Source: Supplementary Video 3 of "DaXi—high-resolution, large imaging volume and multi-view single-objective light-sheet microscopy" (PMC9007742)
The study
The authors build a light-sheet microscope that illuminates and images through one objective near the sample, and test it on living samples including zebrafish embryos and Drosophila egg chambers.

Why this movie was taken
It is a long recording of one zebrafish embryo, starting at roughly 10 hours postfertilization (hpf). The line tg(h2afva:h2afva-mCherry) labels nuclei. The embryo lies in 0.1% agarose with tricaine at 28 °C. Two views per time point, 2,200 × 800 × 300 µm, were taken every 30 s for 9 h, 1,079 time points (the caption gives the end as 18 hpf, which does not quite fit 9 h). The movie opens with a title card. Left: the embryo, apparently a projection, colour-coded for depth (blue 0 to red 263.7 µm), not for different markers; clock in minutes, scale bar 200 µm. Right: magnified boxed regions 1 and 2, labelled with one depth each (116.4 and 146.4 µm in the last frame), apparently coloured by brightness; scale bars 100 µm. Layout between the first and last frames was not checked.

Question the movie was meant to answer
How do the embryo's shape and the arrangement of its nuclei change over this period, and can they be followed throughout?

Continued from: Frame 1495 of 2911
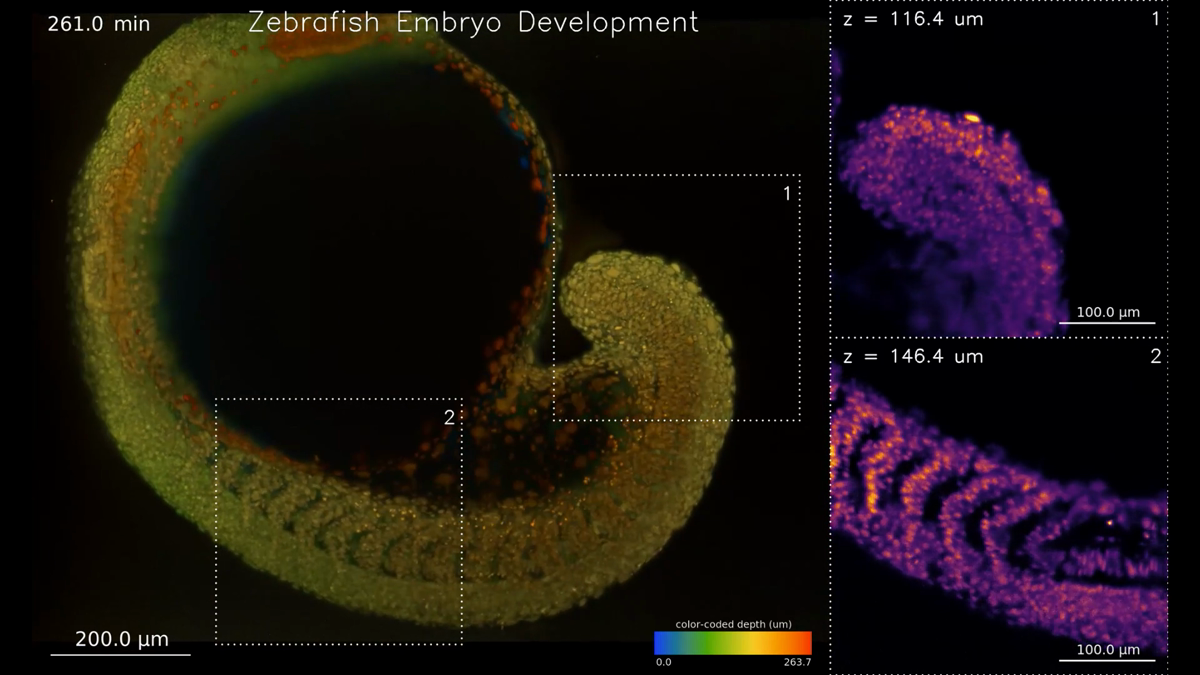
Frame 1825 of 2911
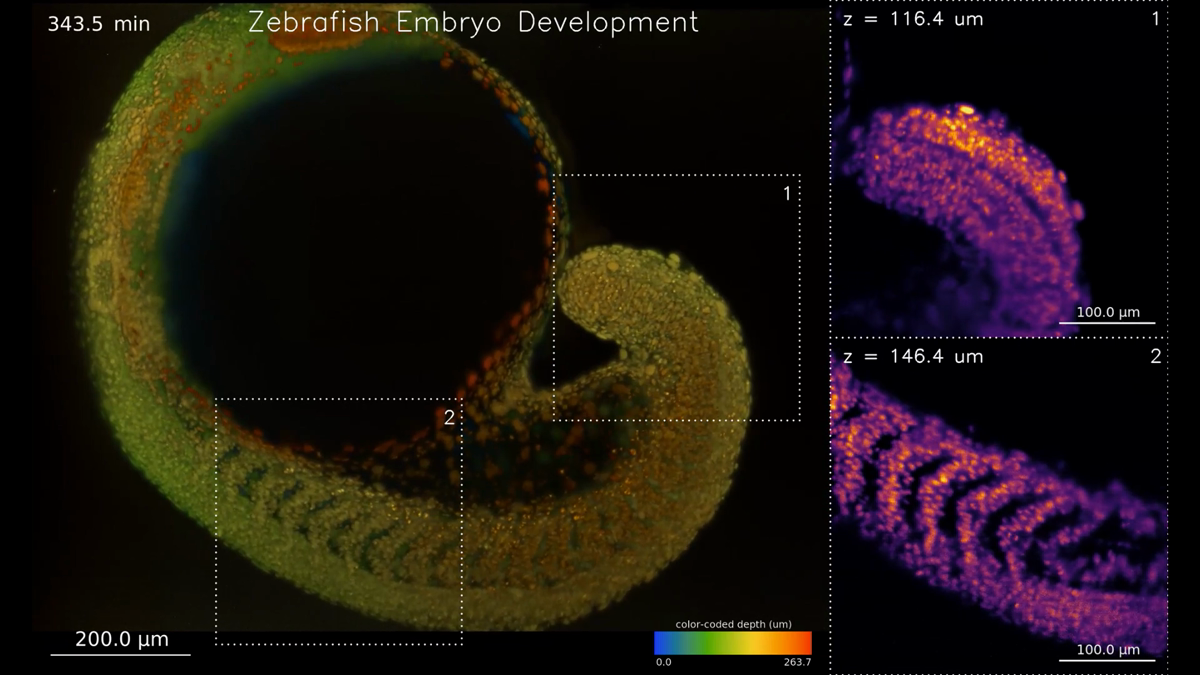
The embryo is lengthening its tail and separating it into distinct tissue layers. The outer curve bows away from the yolk by roughly 25 µm while the tip stays near the yolk surface, so new length mostly goes into a wider arc. The cleft beneath the tail opens into a triangle bordered by the probable yolk extension. Inside the tail, the faint gap beneath the outer layer sharpens around mid-interval into a long slit, spreading toward the tip. This suggests the dense outer layer, probably neural tube, is parting from notochord or mesoderm, although a shifting plane may contribute.

In the trunk, the chevrons keep a spacing of about 40-45 µm and slide roughly 20 µm tailward, into territory where the stacked row of nuclei lay. Muscle cannot form from notochord, so this favours the trunk moving through the fixed plane.

A strongly labelled nucleus remains on the tail surface throughout, far longer than a normal mitosis, which favours a skin cell or a retained dying one. The compact point beside the stacked row persists until about 310 min, then gives way to fainter specks. Some 50 minutes without paired daughters favours condensed chromatin of a dying cell over division.

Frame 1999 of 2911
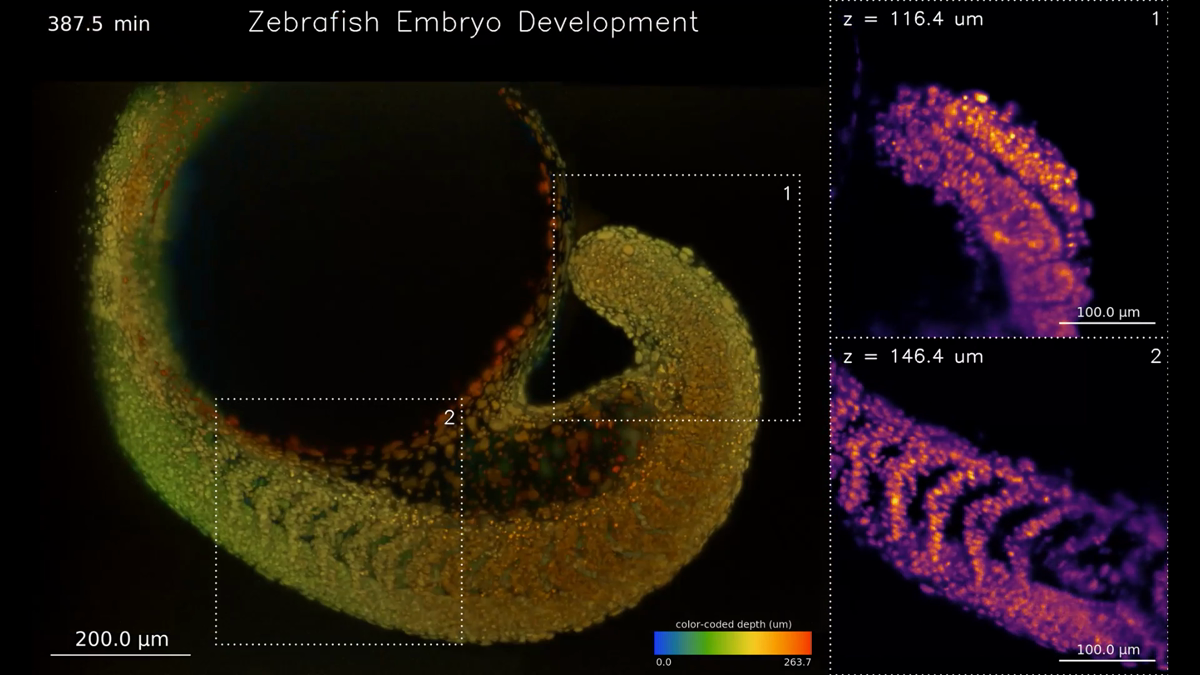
The tail keeps separating its tissues over these 44 minutes. The slit beneath the dense outer layer, probably neural tube, gradually becomes a continuous gap toward the tip, while the tip shifts about 25 µm headward along the yolk and the cleft against the yolk stays open. From roughly 365 min, nuclei below the slit outline block-like groups toward the tail's base, crossed by narrow transverse gaps, probably somites. They emerge gradually, then look crisper once the recorded field jumps at the end, which also cuts off the front of the head; a drifting plane may still reveal segments formed earlier.

In the trunk, chevrons of nuclei alternate with nucleus-free spaces that are now nearly as wide. These spaces trace back without a break to the gaps between the early somite blocks, so they mark the segment borders, while the rows of nuclei lie mid-segment. In other zebrafish work, fast muscle precursors elongate until both ends reach the segment borders (PMC2543113); unlabelled cytoplasm at the ends of such cells would probably widen the spaces this way. Membrane or muscle labels would decide.

The intense tail-surface nucleus persists, making ordinary mitosis still less likely.

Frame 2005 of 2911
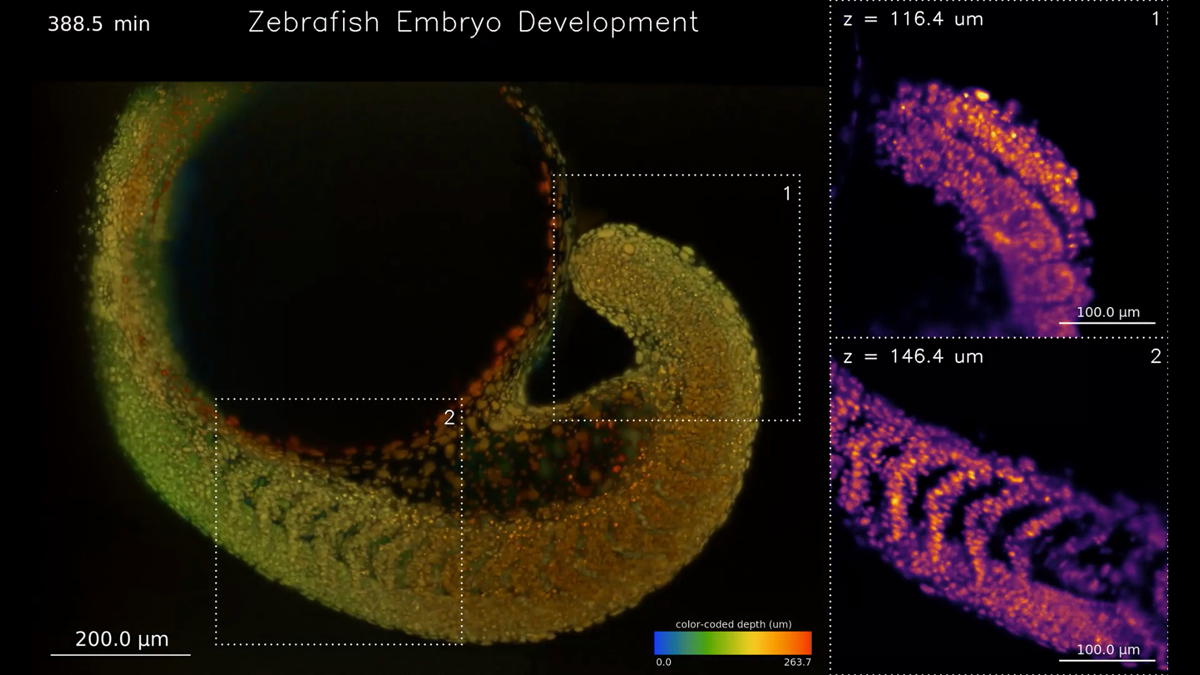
The embryo holds its form over this minute, as expected when tail growth and somite formation take tens of minutes. The rounded groups at the tail's base keep their outlines, with nuclei lining much of their edges around a less ordered interior. That pattern supports my reading of them as young somites with an epithelial border. The slit separating them from the probable neural tube also stays open, and the trunk chevrons keep their spacing.

Near the tail tip, on the side facing the yolk, a small ring of nuclei about 20 µm across surrounds a dimmer centre at both times. It could be cells around a narrow lumen, such as a remnant of Kupffer's vesicle or the forming tail gut, but one plane without a membrane label cannot show a lumen.

The intense tail-surface nucleus persists with a small, separate bright point beside it. If that is a chromatin fragment, it would favour a dying cell, though it could be a neighbour.

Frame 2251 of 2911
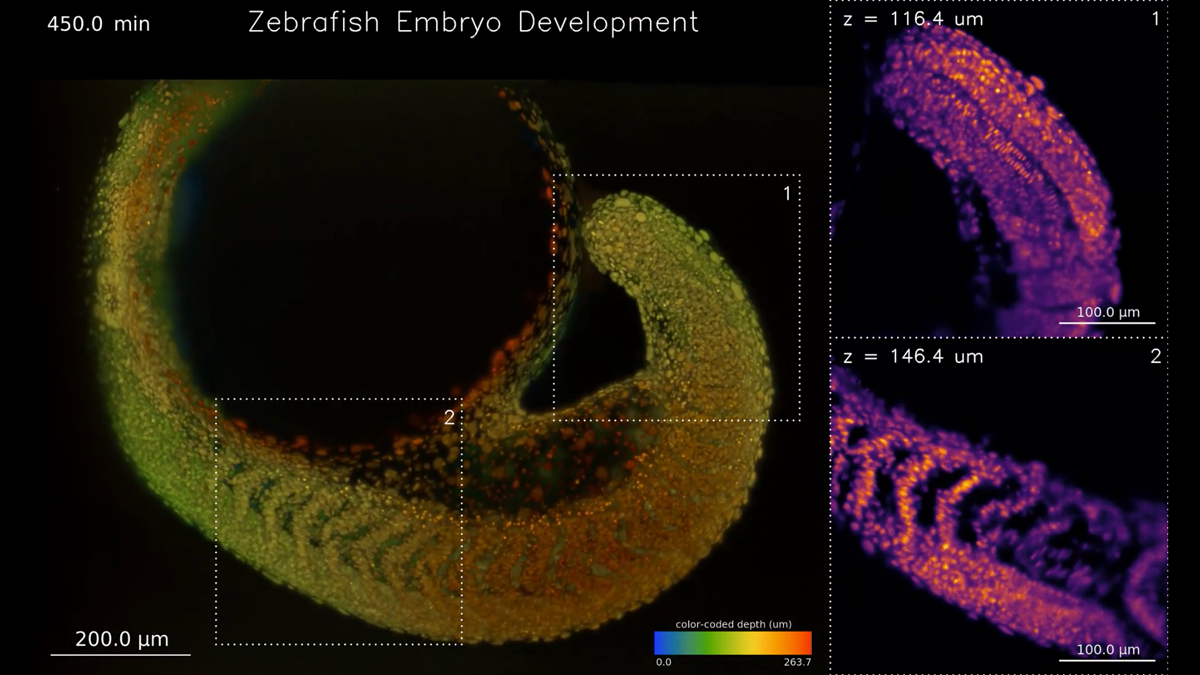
The tail is straightening as it extends: over about an hour its tip slides roughly 45 µm headward along the yolk, still within several micrometres of it, while the tail becomes slimmer and the cleft beneath it broadens. Axial elongation probably drives this; a stiffening notochord might help, though nothing here measures force.

Inside the tail, thin nuclei stacked crosswise to the axis now lie just beneath the slit under the dense outer layer. That is the position and packing expected of notochord cells below the neural tube; in zebrafish, such coin-like stacks arise as notochord cells intercalate and flatten. The row is clear from about 425 to 429 min, gone by 432 and back by 450, so the tail is shifting abruptly through the fixed plane, and sudden notochord formation is not established.

Two surface nuclei exchange prominence. A neighbour about 35 µm toward the tail's base brightens from about 400 min and is the more intense by about 417, as the older one dims to an ordinary flat profile. Passing plane position probably explains both, which favours ordinary skin nuclei.

The trunk keeps its chevrons. A curved row of nuclei appears at their tailward end, probably a neighbouring segment brought into view by the same kind of shift.

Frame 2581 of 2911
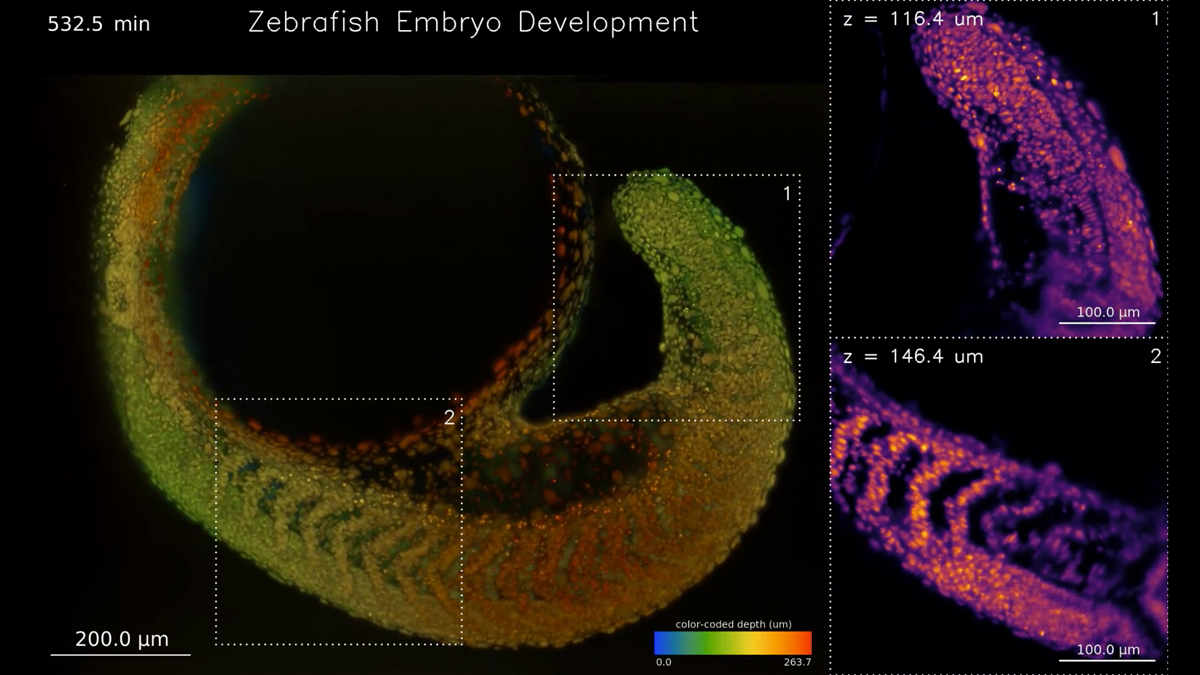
The tail is unbending and extending away from the yolk: its tip moves outward by roughly 40-50 µm, most clearly in the second half of these 82.5 minutes, and the cleft beneath it widens. The distal tail's depth coding also becomes shallower, so the tail is probably swinging sideways as well as outward.

Under the dense outer layer, the crosswise nuclei form a longer stack early on and stay visible for most of the interval, strengthening the case for notochord beneath neural tube. The row later shortens toward the tail's base, which fits the tail tilting out of the fixed plane better than loss of notochord cells.

On the tail's yolk-facing side, a thin line of nuclei, probably epidermis, becomes separated from deeper tissue by a growing nucleus-poor space. This may be the end of the yolk extension or a matrix-filled space; the changing plane could exaggerate it.

Trunk chevrons persist, and similar segments become clearer farther tailward, consistent with front-to-back muscle maturation. A large, oval nucleus on the tail's outer surface late on looks more like skin than a dividing cell.

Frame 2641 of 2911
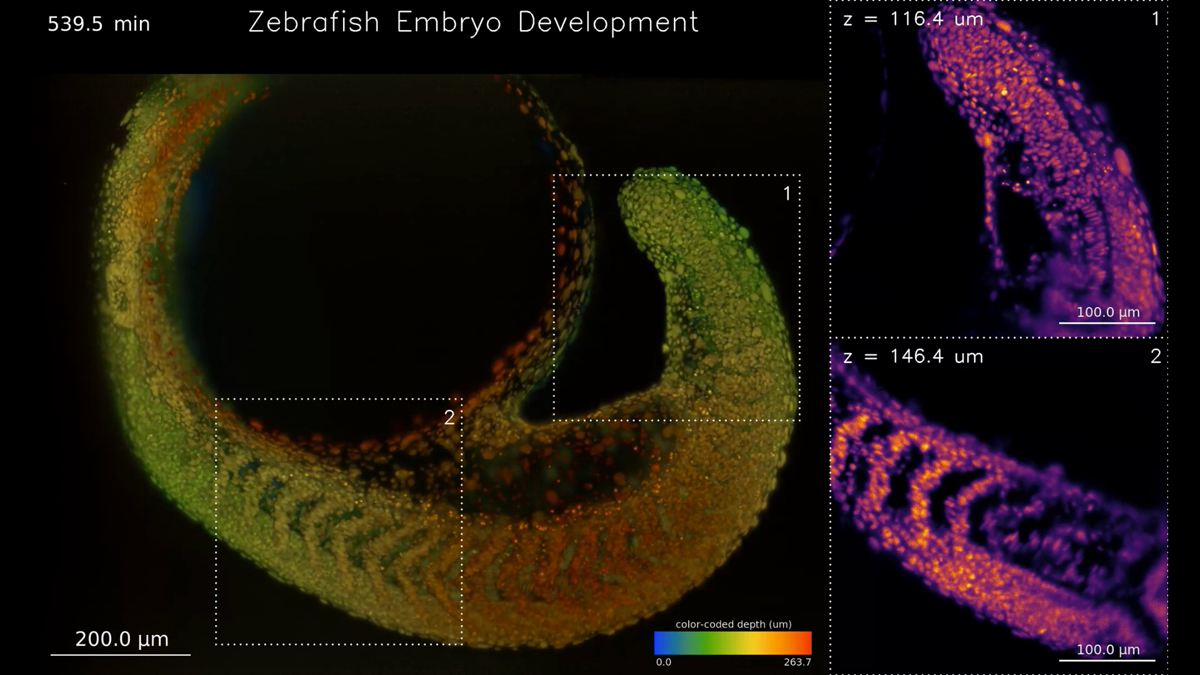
The embryo is still slowly unbending its tail: over the 7 min of development recorded here, the tip moves only several micrometres farther from the yolk. The clock then holds at 539.5 min, so the later stillness is the recording's end rather than developmental arrest.

Inside the tail, the crosswise stack of nuclei beneath the probable neural tube reappears slightly farther toward the tail's base. That reverses its earlier shortening within minutes, supporting a tilting tail and a notochord that was there throughout.

The oval nucleus on the outer surface keeps its smooth outline, over 20 µm long. That size suits a flat cell of the enveloping layer, or periderm, whose nuclei are often large in zebrafish. A few small, intense points persist in the yolk-side space; they could be loose mesenchyme or dying-cell fragments.

Trunk chevrons are unchanged. With the tail free and the yolk extension formed, the embryo has reached a late segmentation stage, still without visible large-scale tissue loss.

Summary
The embryo builds its posterior body by subdividing paraxial mesoderm into somites while the tail elongates and separates from the yolk. H2afva-mCherry shows this only through nuclei. At 0 min the body already wraps most of the yolk, with a blunt tailbud and a row of somite clefts, so it was past the end of gastrulation. By 62.5 min block-like somites are clear in the imaged trunk plane, and the tailbud has rounded outward. By about 150 min the somites' borders bend into chevrons, which deepen by 260 min as the tail curls over the yolk and a probable yolk extension forms. Meanwhile the trunk segments slide steadily tailward through the fixed boxed region, by roughly 100 µm over the recording. By 387.5 min a slit separates the probable neural tube from deeper tail tissue, and chevron rows alternate with wide nucleus-free spaces. The tail then straightens, its tip first sliding headward along the yolk until about 450 min and clearing it by about 30 µm at 539.5 min, with stacked, probably notochord, nuclei inside. In other zebrafish work, elongation at tailbud stages occurs mainly in unsegmented tissue, and notochord expansion lengthens segmented tissue later (PMC8327291); neither contribution was measured here. No large-scale tissue loss appears.

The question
The movie answers this partly: clearly for body shape and tissue arrangement, but only for a few individual nuclei. Frames 445, 703, 1489, 1999 and 2641 show the body going from a curved band with a blunt tailbud to a chevron-segmented trunk with a free tail. Tissues can be followed throughout, except the front of the head, which leaves the field by frame 1999; individual segment gaps can be followed from about 30 min to the end. Single nuclei are resolved in the magnified planes, but tissue drifts through them, so appearance and disappearance need not mean division or death. One tail-surface cell was followed through condensation and separation into two, probably a slow division. Tracking through the full volumes may still work for the rest. The clock confirms about 9 h, but the starting morphology looks older than 10 hpf.

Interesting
Nuclei in the trunk chevrons are separated by spaces almost as wide as the rows by 387.5 min. Because those spaces descend unbroken from the early somite gaps, the rows are probably segment centres, as expected if elongating muscle precursors hold their nuclei away from their ends. I am fairly confident; a membrane label plus a slow-muscle and fast-muscle reporter would decide.

A tail-surface cell condenses its chromatin at about 160 min, bulges out for some 45 minutes and yields two bodies at about 205 min, at least one of which becomes a smooth nucleus. That favours division of a skin cell, oddly slow, over extrusion of a dying one; confidence is moderate, and a membrane or spindle label would test it. A different nucleus on that surface stays intense from around 250 min to about 415 min, then dims as a neighbour takes over, so the later bright nucleus is not the same cell. Ordinary skin nuclei crossing the plane may explain both; tracking in three dimensions with a periderm reporter and a live apoptosis marker would test it.

The tail first curls toward the yolk, then unbends late, when stacked probable notochord nuclei become visible. Notochord stiffening could help straighten it, but this timing is only a correlation, and tilting affects when the stack is seen. Confidence is low; disrupting the notochord sheath or vacuoles, or ablating notochord locally, while measuring tail curvature in three dimensions would test it.

